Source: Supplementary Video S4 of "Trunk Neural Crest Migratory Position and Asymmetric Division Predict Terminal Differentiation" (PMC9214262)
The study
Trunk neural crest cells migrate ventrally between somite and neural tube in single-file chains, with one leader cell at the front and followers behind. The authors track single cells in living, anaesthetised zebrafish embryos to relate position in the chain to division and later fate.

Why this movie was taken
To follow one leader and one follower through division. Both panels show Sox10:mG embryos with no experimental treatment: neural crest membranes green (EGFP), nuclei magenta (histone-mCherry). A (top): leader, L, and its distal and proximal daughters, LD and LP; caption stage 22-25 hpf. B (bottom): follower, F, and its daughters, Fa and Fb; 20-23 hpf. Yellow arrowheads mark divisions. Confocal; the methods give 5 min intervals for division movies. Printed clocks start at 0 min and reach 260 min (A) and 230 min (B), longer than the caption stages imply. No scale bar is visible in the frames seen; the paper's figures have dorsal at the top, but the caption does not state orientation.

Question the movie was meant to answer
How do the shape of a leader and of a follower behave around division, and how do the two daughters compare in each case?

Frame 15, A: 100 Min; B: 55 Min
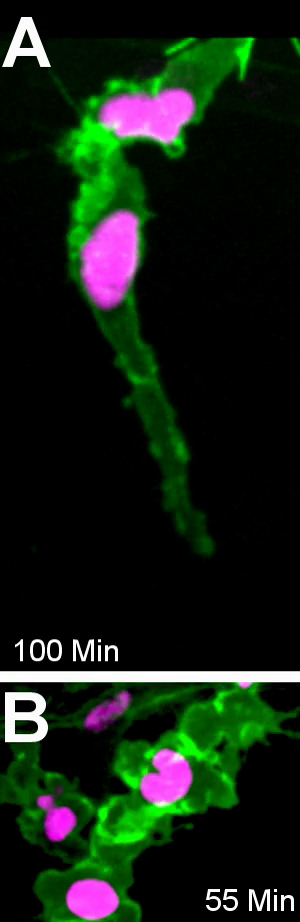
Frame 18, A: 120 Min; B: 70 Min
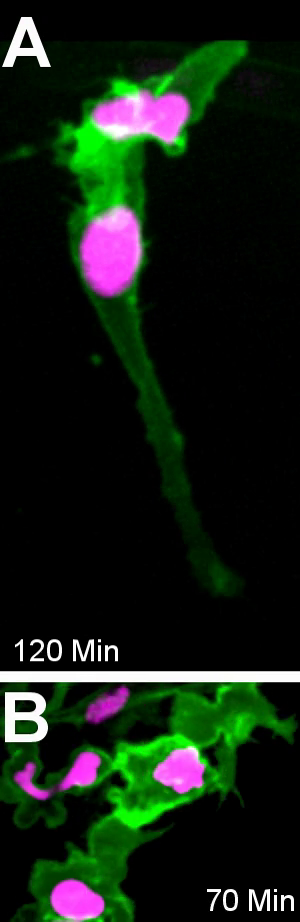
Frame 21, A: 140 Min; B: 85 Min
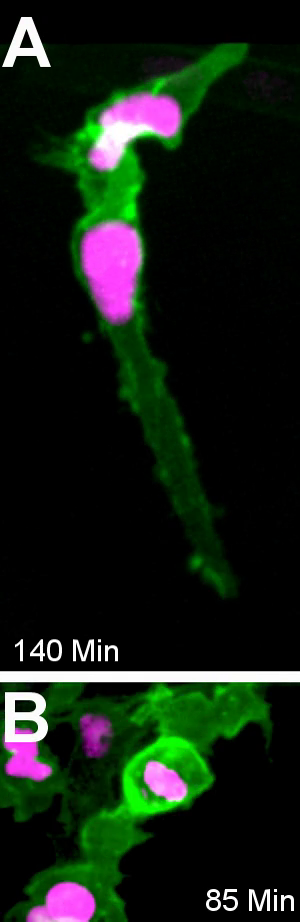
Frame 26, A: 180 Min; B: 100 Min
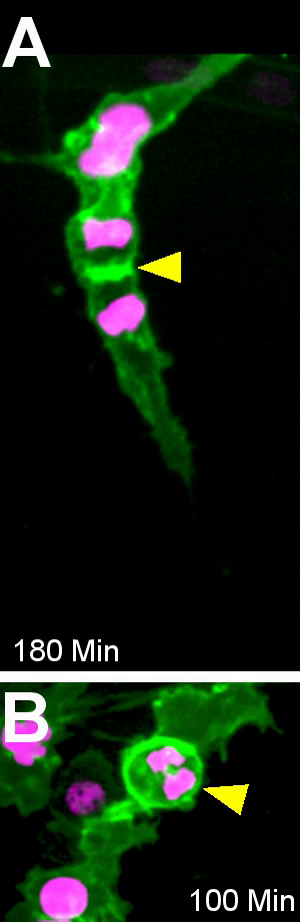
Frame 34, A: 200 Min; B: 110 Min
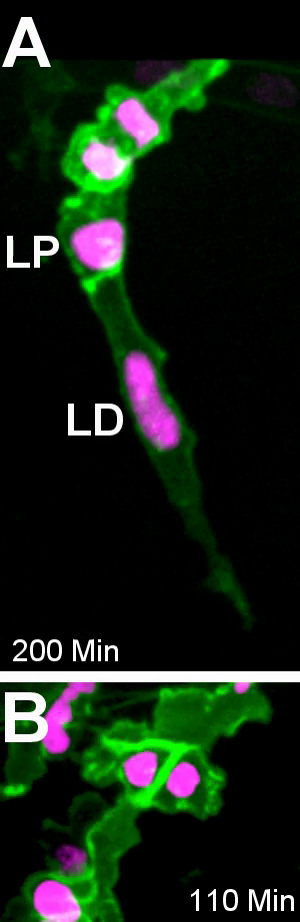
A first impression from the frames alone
The leader's unequal division seems to come from where its nucleus sits, not from an off-centre partition of the cell body. Seen: at 180 min two chromatin masses of similar area lie on either side of a membrane band roughly midway between them, in a body that is still elongated. The band leaves a short rear piece on one side and all of the remaining front process on the other. Inference: a polarised cell with a rear nucleus could make one large and one small daughter with an ordinary centred spindle, because the long process goes wholly to the distal daughter. This differs from classical asymmetric division, where the spindle is displaced within a rounded cell. In general, rounding normally erases such geometry, so incomplete rounding would be the key step. The 20 min steps leave metaphase unseen.

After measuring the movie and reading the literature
Rear nucleus and incomplete rounding: already known
In one zebrafish embryo movie, a leading neural crest cell divides without becoming round and with its nucleus near its back end, so the front daughter inherits the long process, a pattern whose mechanism a later paper sharing two of the authors has already worked out.

What could not be tested comes first. No spindle poles are labelled, metaphase is not sampled in this leader, and nothing was perturbed. The cause of the unequal division is therefore untested here, and the pixel evidence is from one leader, with one more for comparison.

The observation holds. At 180 min two chromatin masses of nearly equal area (1318 and 1387 px) flank a full-width membrane band, 39.5 and 44.8 px from their centres. The cell is still about four times longer than wide. A short rear piece lies on one side, the whole front process on the other. With one image every 20 min, 140-200 min is four pictures. The process draws back by about 35% before cytokinesis and then extends again, so rounding is partial rather than absent.

Other cells give a mixed picture. The panel B follower, at 5 min steps, is round from about 80 min through anaphase. A Video 3 leader has condensed chromatin while its front process is still out, then divides. A late leader in Video 1, near 45 hpf, is rounded in mitosis. So two of three leader divisions seen stay elongated, and this is not an invariable leader trait.

The interpretation is half right. The nucleus lay 14-20% of the way from rear to tip and the plane formed at 22-28%. This fits a plane set near the nucleus and shows no rearward displacement, though the plane is somewhat more central than the nucleus had been. In Video 3 both nucleus and plane are less rearward, the predicted order, but two cells prove little. The plane is still off-centre in the cell, so 'nucleus position' and 'off-centre partition' are possible cause and consequence, not alternatives. Equal spacing to the band says little, because a furrow normally bisects its spindle. My 2D outlines do not establish unequal volume; the paper's 3D data do.

The source already states that the plane lies at the rear, that cytoplasm is split unequally, and that the leader keeps its shape while the follower rounds, and Fig. 4 renders this same cell. It does not name nucleus position. PMC7619237 does: only crest leaders that evade rounding make unequal daughters, they carry rearward nuclei, and in endothelial and progenitor cells nucleus position sets plate, furrow and size ratio. The finding is real but published. The small gap left, in what I read, is a cell-by-cell test of nucleus position within neural crest leaders.

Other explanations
1) Spindle actively displaced by cortical polarity, about 13%. For: the paper suggests Notch/Numb-linked spindle polarity, and poles are not labelled here. Against: the plane is not further to the rear than the nucleus was (14-20% before, 22-28% at division). 2) Brief full rounding between 160 and 180 min, then re-elongation, about 5%. For: the gap is unsampled, the process shortens, and the Video 1 leader does round. Against: the follower stays round for about 20 min and through anaphase, this leader is elongated at both ends of the gap, Video 3 shows the process at the condensed-chromatin stage, and the caption says the leader keeps its shape. 3) Projection or display effect, or LD enlarging only after division, about 2%. For: my 2D volume estimate is not decisive. Against: the paper's 3D volumes differ in 10 leader divisions, and the representative trace differs from its first points after division. Confinement between somite and neural tube, rather than leader identity, may be why rounding is incomplete; not tested.

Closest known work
Nearest: PMC7619237 (Lovegrove et al., Science 2025, Alhashem and Linker among the authors; opened). Same: trunk neural crest leaders divide isomorphically, only those evading rounding give unequal daughters (Fig. 1J, n=17), and unequally dividing crest cells have front-rear asymmetry and a rearward nucleus; in endothelial and neural progenitor cells nucleus position predicts plate, furrow and size ratio, with micropattern and ROCK or myosin tests. Left as new: in the passages read, the nucleus-position correlation and manipulation are not shown in neural crest. Its supplements and movie S7 could not be checked, nor whether it reuses this cell. PMC4872764 (opened): cells in 3D collagen stay elongated through mitosis and shape sets the axis; unequal daughters not its subject in passages read. PMC4893160 (opened): same lab, earlier reported leaders' daughters of similar size (data not shown), which goes against unequal size. PMC9129880 (opened): an earlier unequal division makes the leader itself. Costa et al. 2016 (tip cells) was not found in searches and is known here only as cited.

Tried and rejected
Rotation volumes from 2D outlines: the ratio crosses 1 with threshold, so not used. Automatic roundness of the follower: neighbours merge into the mask, aspect ratios mostly 1.2-1.8 without a clean time course, so rounding was judged by eye from the bright cortical ring; the measurement does not confirm it. Daughter sizes after the rounded Video 1 division: the next image is 30 min later, labels touch the cells and the LP rear edge is unclear, so cell ratio was not measured. Tip positions after 200 min reach the edge of the analysed area. Equal spacing as proof of a centred spindle: rejected as uninformative.

